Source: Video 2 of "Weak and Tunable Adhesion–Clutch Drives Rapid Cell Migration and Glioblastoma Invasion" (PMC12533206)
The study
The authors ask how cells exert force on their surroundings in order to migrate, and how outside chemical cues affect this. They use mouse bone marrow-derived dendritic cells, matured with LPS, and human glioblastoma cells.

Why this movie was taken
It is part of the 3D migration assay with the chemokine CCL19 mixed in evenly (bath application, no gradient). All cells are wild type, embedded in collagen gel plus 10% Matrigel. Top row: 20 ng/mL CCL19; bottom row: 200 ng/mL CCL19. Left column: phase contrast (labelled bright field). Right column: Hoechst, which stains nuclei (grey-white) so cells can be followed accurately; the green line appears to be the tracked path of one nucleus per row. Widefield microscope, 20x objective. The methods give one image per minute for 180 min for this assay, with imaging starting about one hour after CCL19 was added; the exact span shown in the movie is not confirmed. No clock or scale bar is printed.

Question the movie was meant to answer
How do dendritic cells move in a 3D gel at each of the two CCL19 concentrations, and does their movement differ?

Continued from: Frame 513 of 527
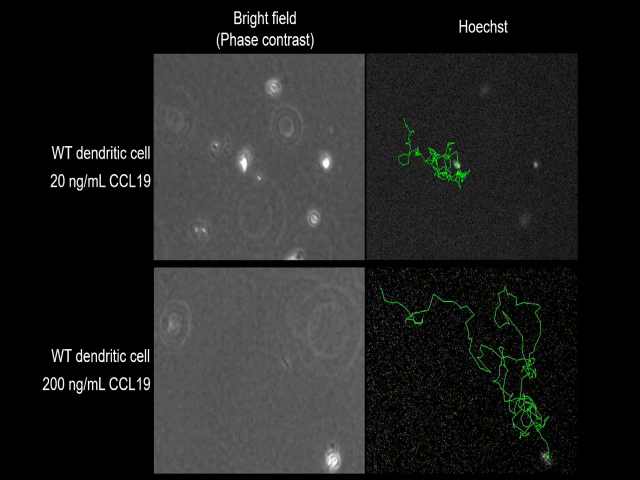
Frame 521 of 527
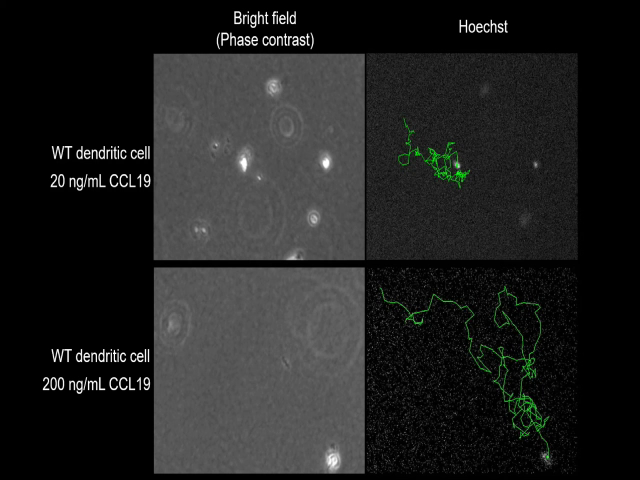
Neither tracked dendritic cell migrates or remodels over this interval. Bodies, lobes, nuclei and tracks stay in place at both doses, as do the neighbours and small pieces. Because even the most changeable outlines freeze together, this is a held closing image rather than simultaneous arrest of the cells.

The completed tracks show wild-type cells searching without an imposed direction at both concentrations. The 200 ng/mL cell combines long runs with local looping and covers much of the field on a track about twice as long, whereas the 20 ng/mL cell repeatedly turns back and remains in a compact tangle. Stronger CCR7 signalling could have helped sustain its actin front, but pore geometry or individual variation could also explain this, and in a flow-chamber study dendritic cells in uniform CCL19 travelled no farther than unstimulated ones (PMC9395945). With one tracked cell per dose, the difference is suggestive, not a demonstrated concentration effect.

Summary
LPS-matured dendritic cells probably crawl through this gel in an amoeboid way: actin extends a front, myosin II contracts the rear, and the nucleus is carried through the pores. In other work, mature dendritic cells also use formin-driven actin at the rear (PMC8914285). None of these is labelled, and nothing here reports whether adhesion passes force to the gel. CCL19 acting on CCR7 can stimulate motility, but even mixing imposes no direction. No clock is shown, but about 180 image changes between frames 28 and 489 match one image per minute, so 26 frames are roughly 10 minutes.

After a held opening image (to frame 27), both tracked cells were crawling by frames 29–31. By frame 105 the 200 ng/mL cell had made a persistent run, while the 20 ng/mL cell stretched and looped locally. Both later formed a front and tail (161, 177), and both repeatedly reversed. The high-dose cell left its tail tip in the gel (about 160), retraced old ground (219–281), ran onward (281–345, 383–407), searched locally, then ran to the field edge by 498. The low-dose cell remained in a compact tangle. The closing image is held from about frame 500. The nuclei followed the bodies; the Hoechst panel lags by a fixed offset, about three minutes at low dose and one at high.

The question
The movie answers this partly. It clearly shows that dendritic cells at both concentrations migrate by runs, pauses, turns and reversals, changing shape as they go (frames 105, 177, 345). The tracked cells differ: at 521, the 200 ng/mL nucleus lies roughly fourteen cell diameters from its origin and the 20 ng/mL nucleus about four, and the high-dose track is about twice as long. This difference is not a demonstrated dose effect. One cell was tracked per dose, untracked cells move at both, the tracks are flat although cells change depth, and there is no CCL19-free control. The paper's wild-type versus shootin1b-knockout movie reuses this same high-dose cell, so it adds no replicate; its knockout cell at 200 ng/mL also stays in a compact tangle, so that pattern is not specific to low dose. Pore geometry or individual variation could explain the difference.

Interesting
1. Three in-focus neighbours at 20 ng/mL stay put from frame 1 to 521, shifting by less than a fifth of a cell diameter, while others crawl. They could have low CCR7, be trapped or be dying. The immobility is certain, its cause unknown. Viability dye, CCR7 staining and imaging of the gel pores would separate these.

2. Small pieces without visible nuclei stay behind the tracked cells at both doses: a lobe at 20 ng/mL (112) and a tail tip at 200 ng/mL (160). Another beside the low-dose field edge keeps stretching and shortening while the larger body leaves (383–447), and the high-dose tip itself lengthens and shifts late (457–513). They could be shed, still-contractile fragments, snagged rears or out-of-focus cells. Confidence is moderate for shedding and low for autonomous motility. Membrane and actin reporters with confocal stacks would test this.

3. The high-dose cell returns to searched ground, sometimes beside its old track (219–281) and sometimes by a new route (407). It could reuse opened channels, respond to locally depleted CCL19, or return by chance. Confidence in any mechanism is low. Tests include imaging collagen and labelled CCL19, and comparing many 3D tracks with random-walk simulations and cells lacking CCR7.

